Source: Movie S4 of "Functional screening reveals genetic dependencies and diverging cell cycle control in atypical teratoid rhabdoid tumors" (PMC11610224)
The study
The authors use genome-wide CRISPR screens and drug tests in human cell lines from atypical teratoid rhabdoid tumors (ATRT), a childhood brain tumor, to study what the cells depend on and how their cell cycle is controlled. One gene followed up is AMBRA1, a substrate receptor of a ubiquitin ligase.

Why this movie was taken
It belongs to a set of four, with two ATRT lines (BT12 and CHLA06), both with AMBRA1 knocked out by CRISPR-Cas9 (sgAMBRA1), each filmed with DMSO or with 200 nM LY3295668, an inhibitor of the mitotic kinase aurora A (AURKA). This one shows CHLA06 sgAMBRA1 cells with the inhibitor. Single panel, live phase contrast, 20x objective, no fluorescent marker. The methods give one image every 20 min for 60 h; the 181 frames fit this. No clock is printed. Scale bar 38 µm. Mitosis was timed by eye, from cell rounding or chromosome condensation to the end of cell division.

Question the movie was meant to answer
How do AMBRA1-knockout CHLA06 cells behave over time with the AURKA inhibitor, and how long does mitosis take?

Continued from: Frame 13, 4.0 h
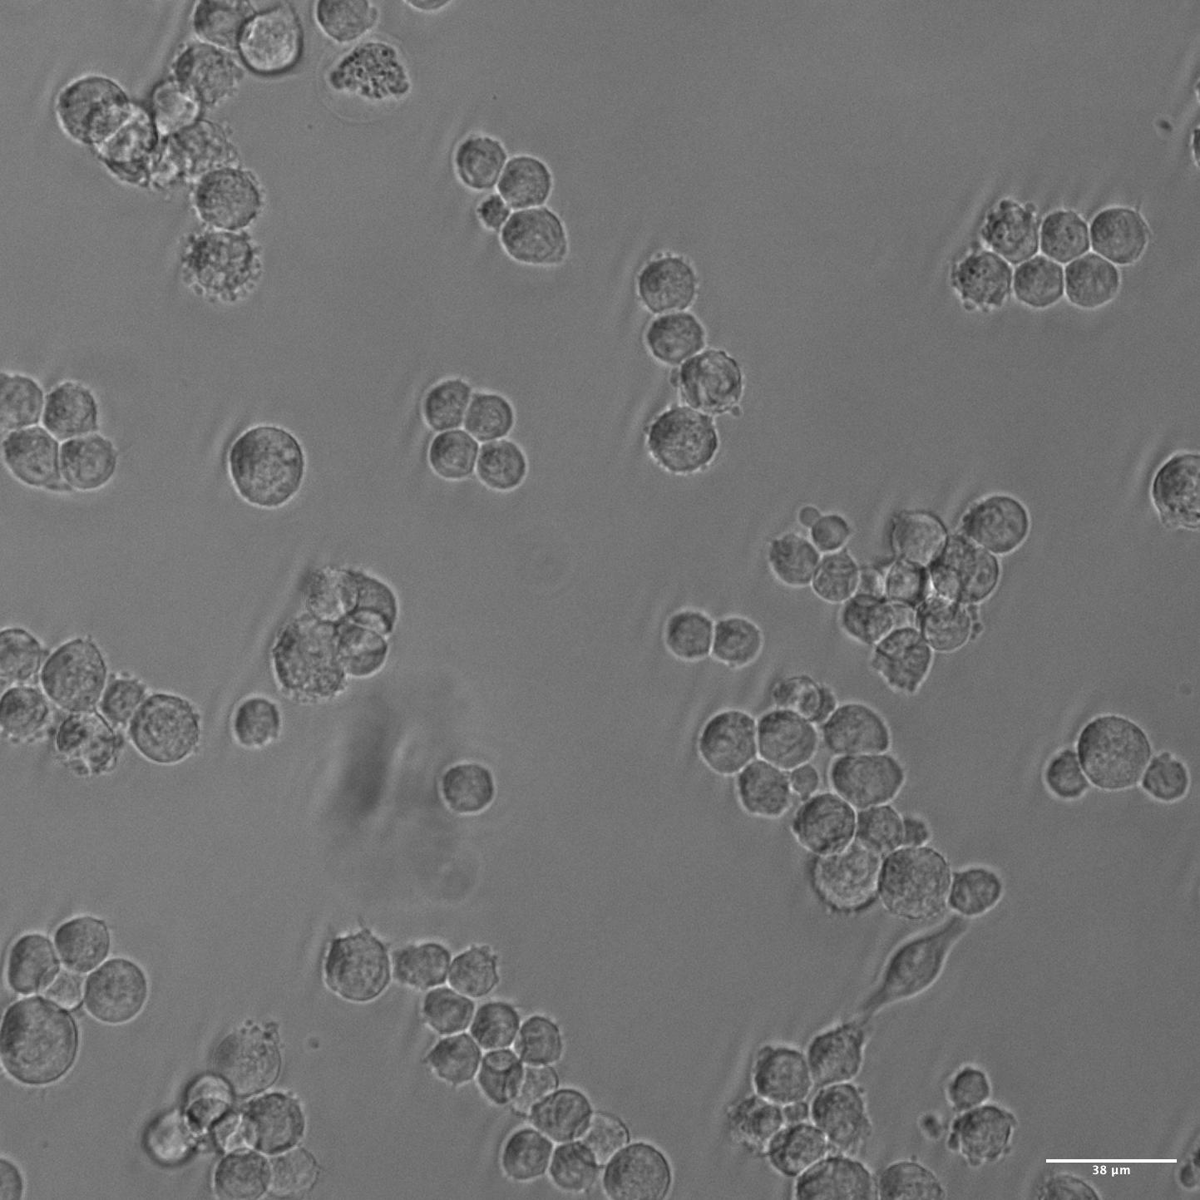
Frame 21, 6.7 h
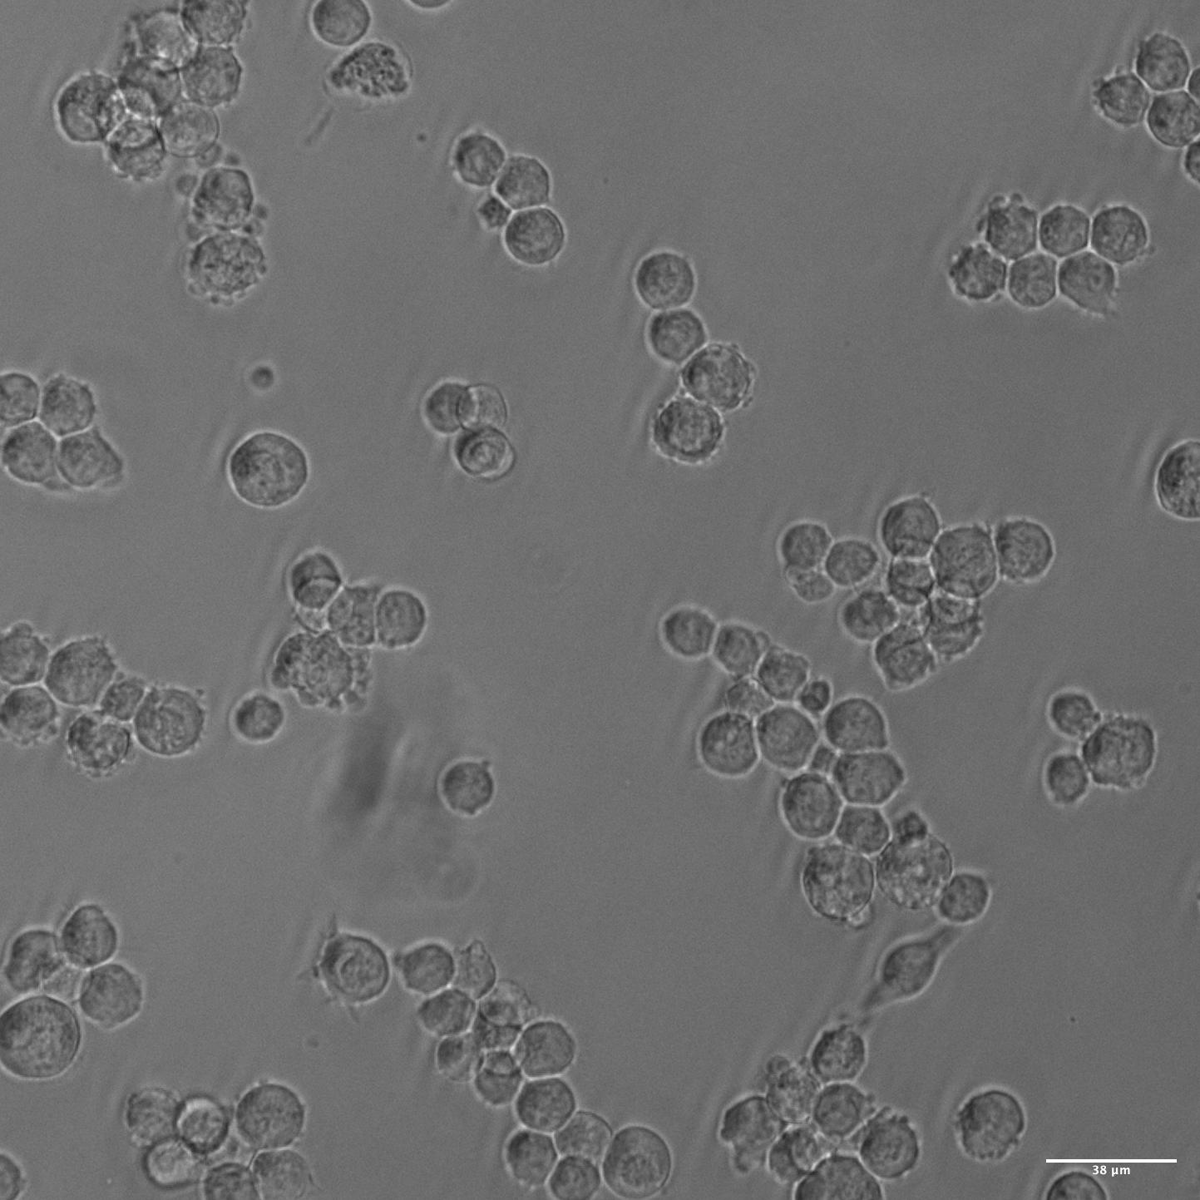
The wave of failed mitotic exits continues, and for the first time a whole episode can be timed. The large cell of the right-hand trio, about 20 µm wide, has been round, smooth and uniform inside since 1.0 h; it throws out large lobes at 5.0 h, is a single cell again by 5.7 h, and shows a nuclear outline once more by about 6.3 h. Loss and return of the nucleus around a lobing episode fit a mitosis of roughly 4 h that ends without division. A smaller cell in the lower-left trio behaves alike: its probable nuclear outline is gone by 2.3 h, it extends a huge bleb at 5.7 h and is single again by 6.3 h, 3–4 h after mitotic entry. A cell in the upper-left cluster also lobes at 4.3 h and rounds up smooth. Disordered spindle signals under AURKA inhibition could let a furrow start and regress, probably leaving extra genome copies, but no chromosomes are resolved.

The lower-right cell is mostly one rounded cell again by 4.3 h and is now about 19 µm wide, so it probably drew most of its lobe back in. The spiky cell that lobed at 3.0 h stays undivided and now shows one large round internal outline, probably a re-formed nucleus. In the central-right group, the cell that shed beads has dwindled to a small dense body. I see no convincing division.

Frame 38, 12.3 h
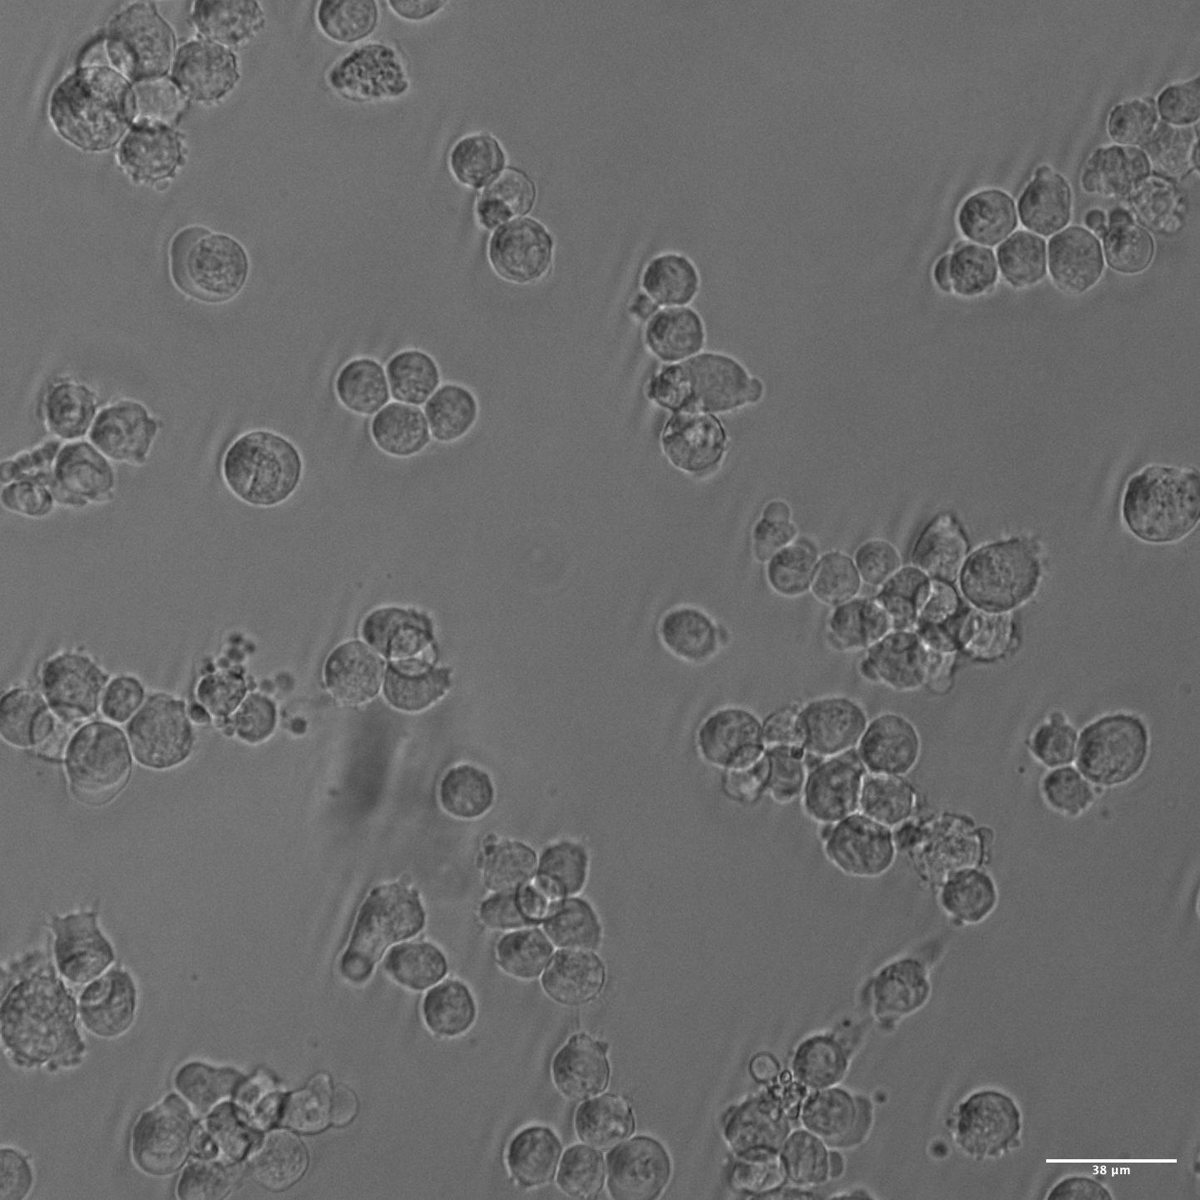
Apoptosis becomes conspicuous over this interval, and the largest cell in the field goes through its own failed exit. The large, knobbly cell at the base of the central-left cluster throws out lobes at 7.0 h, shrinks into a mass of packed beads by 7.7 h that loosens by 10 h, and is down to scattered bodies by 12.3 h. This fits caspase-driven contraction and fragmentation. The upper cell of the knobbly pair below the upper-left cluster also beads at 7.0 h and drifts off. The small dense body left in the central-right group by a cell that lobed at 3.0 h is fragmented by 7.0 h, so one failed exit has led to death.

The huge lower-left cell, about 26 µm across, loses its nuclear outline around 8 h and stays round and smooth. At 11.0 h it erupts in lobes and debris, is a single rough cell by 11.7 h and spreads by 12.3 h: a mitosis of about 3 h without division is likely.

The surviving partner of the knobbly pair becomes smooth and from 8.3 h carries one large crescent-shaped bleb that shifts around its circumference, with no cell inside another. The cell that lobed at 3.0 h is undivided and stretches to about 30 µm, an interphase-like shape. I see no convincing division.

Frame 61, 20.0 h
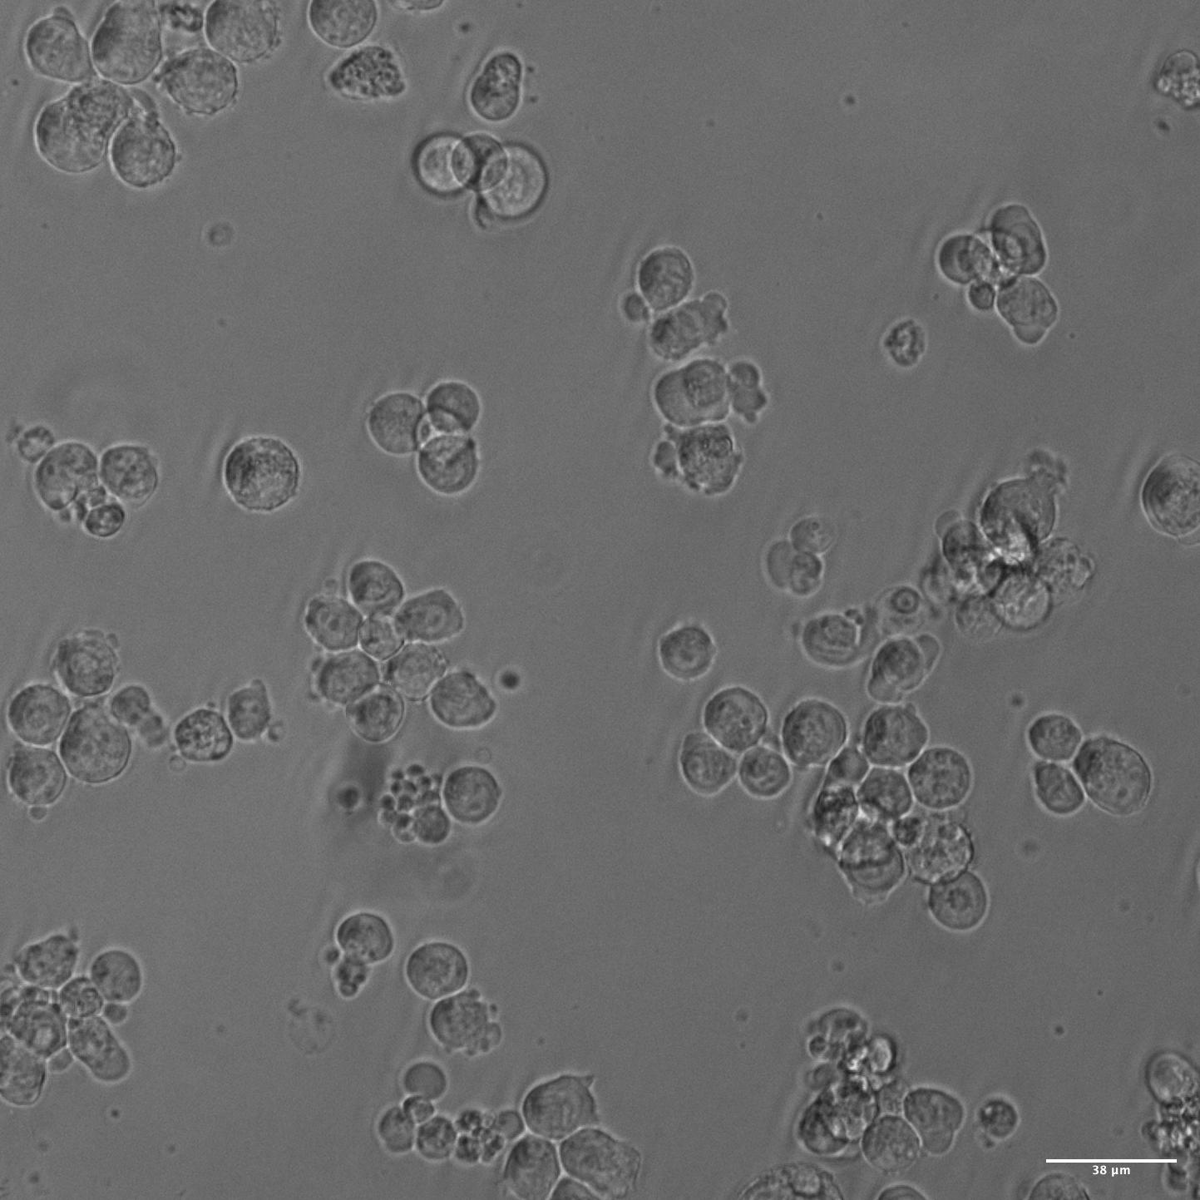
Death is overtaking recovery among the CHLA06 cells, including those that seemed to survive a cortical upheaval. The stretched cell, which I take to be the one that lobed at 3.0 h, stays undivided and still changes shape at 17.7 h, but is beaded by 18.3 h. Its polarity did not mean lasting recovery. The lower-right cell that drew its lobe back stays whole for eleven hours, bulges strongly on one side at 15.0 h and is a packed mass of beads by 15.7 h. A long lag, then collapse within an hour, fits apoptosis after failed mitotic exit, perhaps from missegregation or DNA damage.

Beside it, a cell that is beaded at 14.3 h is replaced by a pale ghost about 29 µm wide by 15.0 h, which suggests that apoptotic cells here go on to lose membrane integrity. Fresh bead clusters elsewhere, and one dense core in a pale envelope, indicate that death is spreading.

A solitary cell of about 23 µm stays round and undivided throughout. An internal outline like a nucleus shows in it at times, for example near 16 h, so a large interphase cell is likelier than lasting mitotic arrest. The huge lower-left cell shows a nuclear outline at 14.0 h, then is hard to follow among smaller bodies at the field edge. I see no convincing division.

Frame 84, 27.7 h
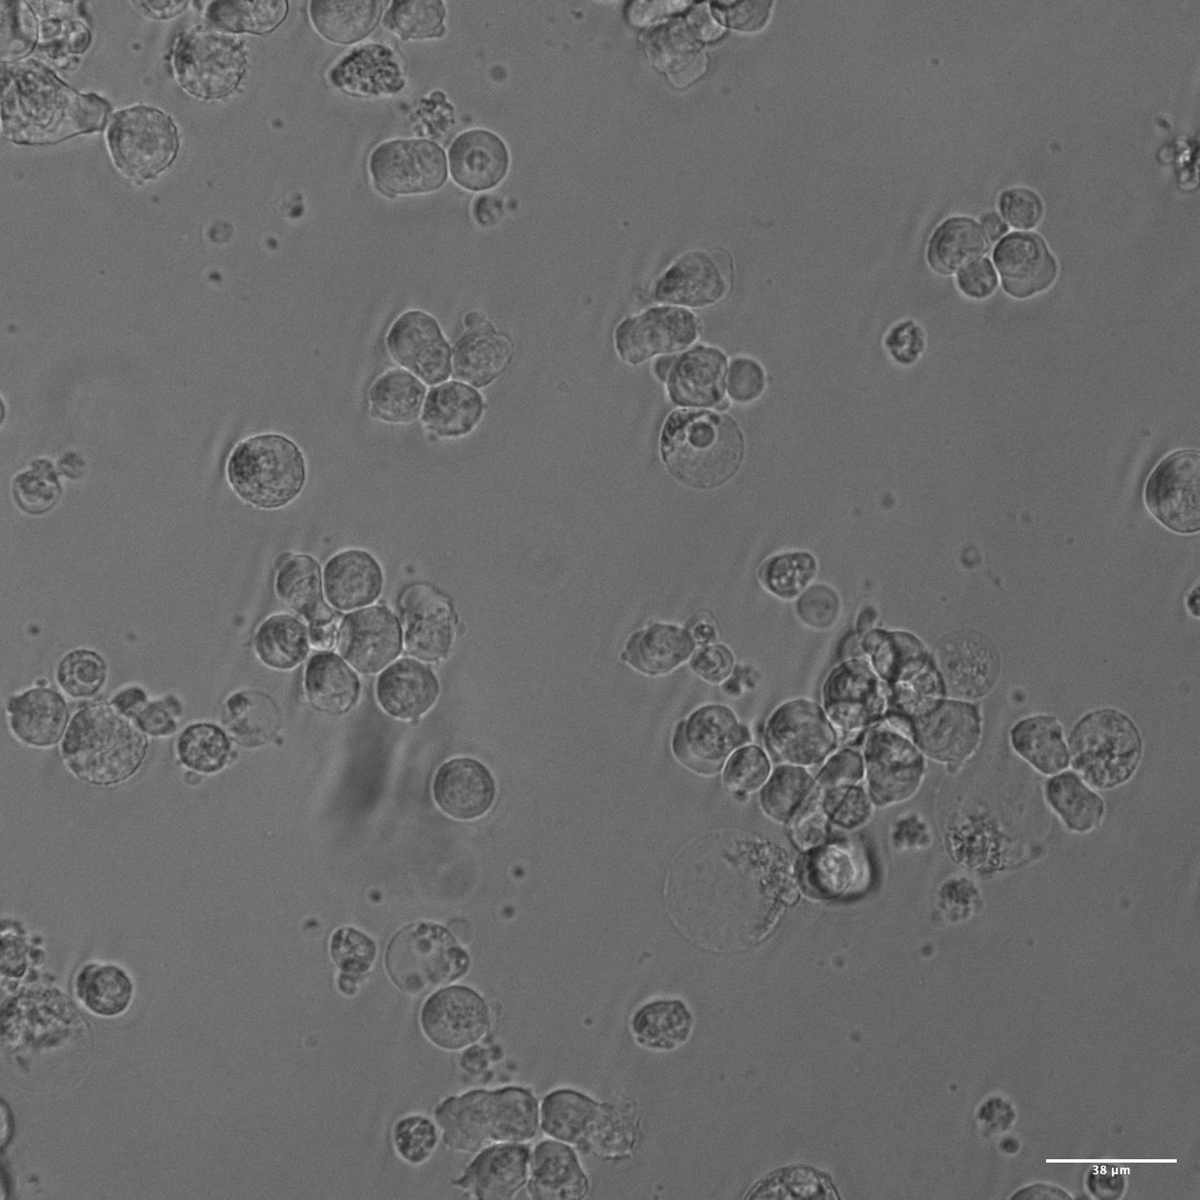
Two forms of CHLA06 death continue side by side, and one leads into the other. Some cells fragment as in apoptosis: the bright upper-right cluster breaks up from about 24.0 h, scatters beads by 25.0 h and has mostly dispersed by 27.7 h. A large cell at the lower-left edge, possibly the huge one seen earlier, is intact at 25.7 h and a granular mass by 27.3 h. Others lose membrane integrity. The knobbly cell at the end of the upper-central chain smooths by 21.3 h, then swells to about 25 µm around a compact round body, probably its nucleus, and stays unchanged. A much larger pale cell swells into a 37 µm ghost, so here great width reflects water entry, not ploidy. Beside two intact cells in the lower-central field, a small group of apoptotic lobes at 24.0 h is a pale ghost with dark fragments by 25.7 h. With no phagocytes, such secondary necrosis probably explains many ghosts, though primary lysis is possible.

The large cell of the right-hand trio becomes densely knobbly at 26.3 h, then recovers undivided at near its original size, so a failed division or an aborted death would both fit. The solitary cell is still round, intact and undivided. I see no convincing division.

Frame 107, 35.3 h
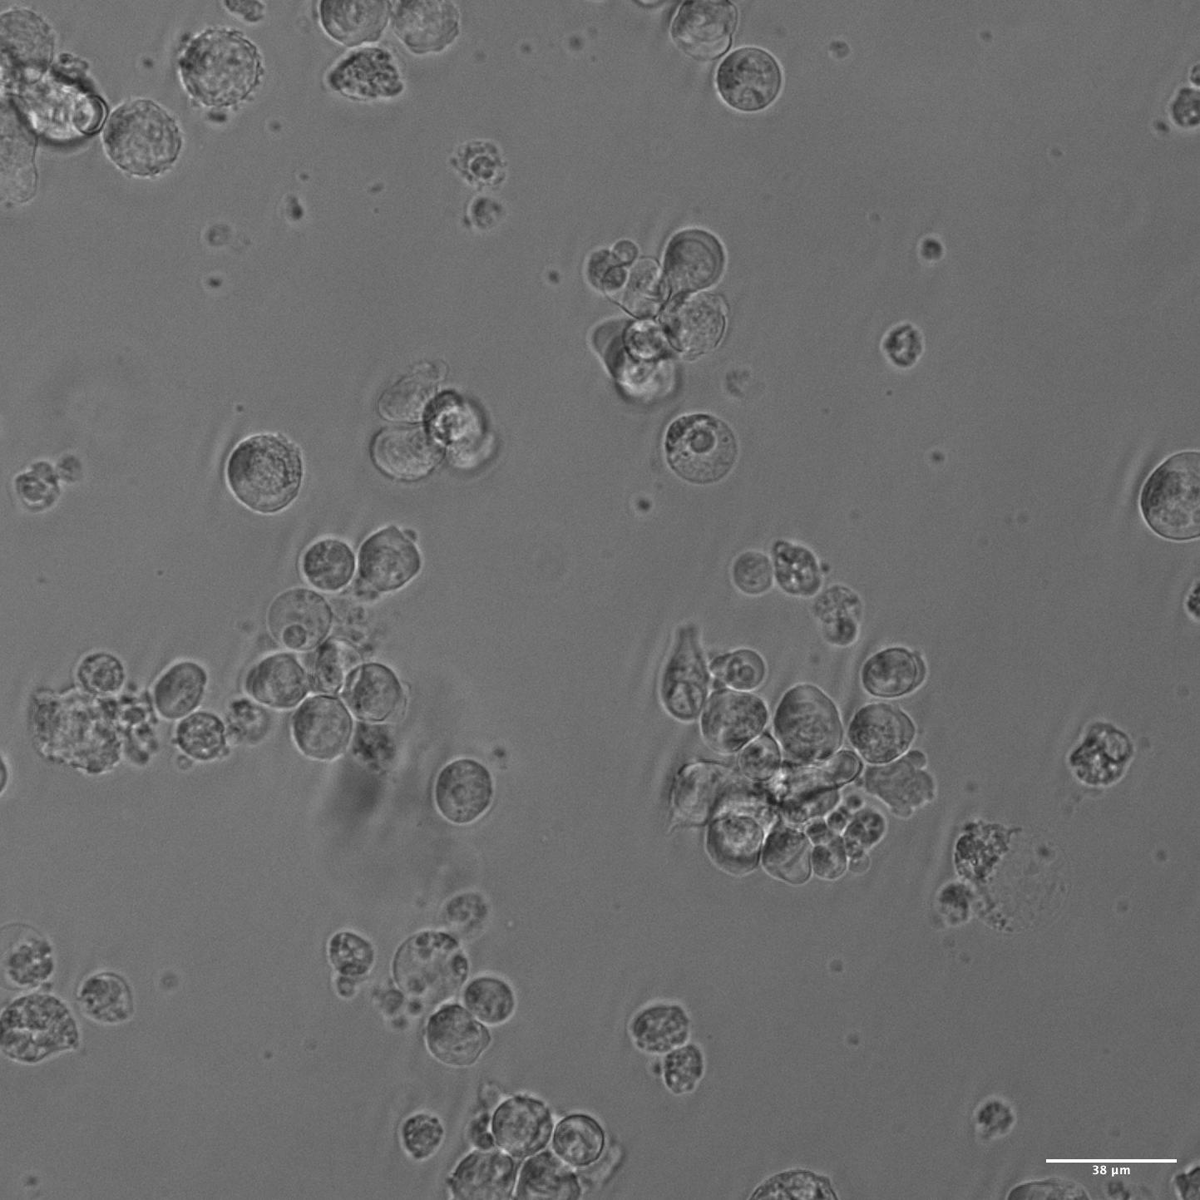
Death keeps removing CHLA06 cells, and another that seemed to have recovered from a cortical episode is probably lost. The right-hand trio breaks up: by 32.7 h beads occupy the site, and one granular body remains. Its large member probably only delayed apoptosis, though a partner could have left alive.

At the left edge, a large cell about 25 µm wide, knobbly at 29.0 h and rounder and smoother by 32.3 h, loses its round shape from about 33 h. By 35.3 h it is a wide, ragged cell with fringed lobes beside separate apoptotic beads, and its interior is rearranging fast rather than frozen like the dead remnants. Another failed mitotic exit or the start of apoptosis would both fit; its outcome is open.

The 37 µm ghost has dispersed, while the smaller ghost shrinks from about 25 to 21 µm around its compact body, consistent with a dead cell passively losing volume.

Survivors still regroup, and one beside the large cluster grows a tapered process, so its cytoskeleton remains active. A smaller cell beside the lower pair more likely arrived than formed by division. The solitary 23 µm cell is unchanged, and I see no convincing division.

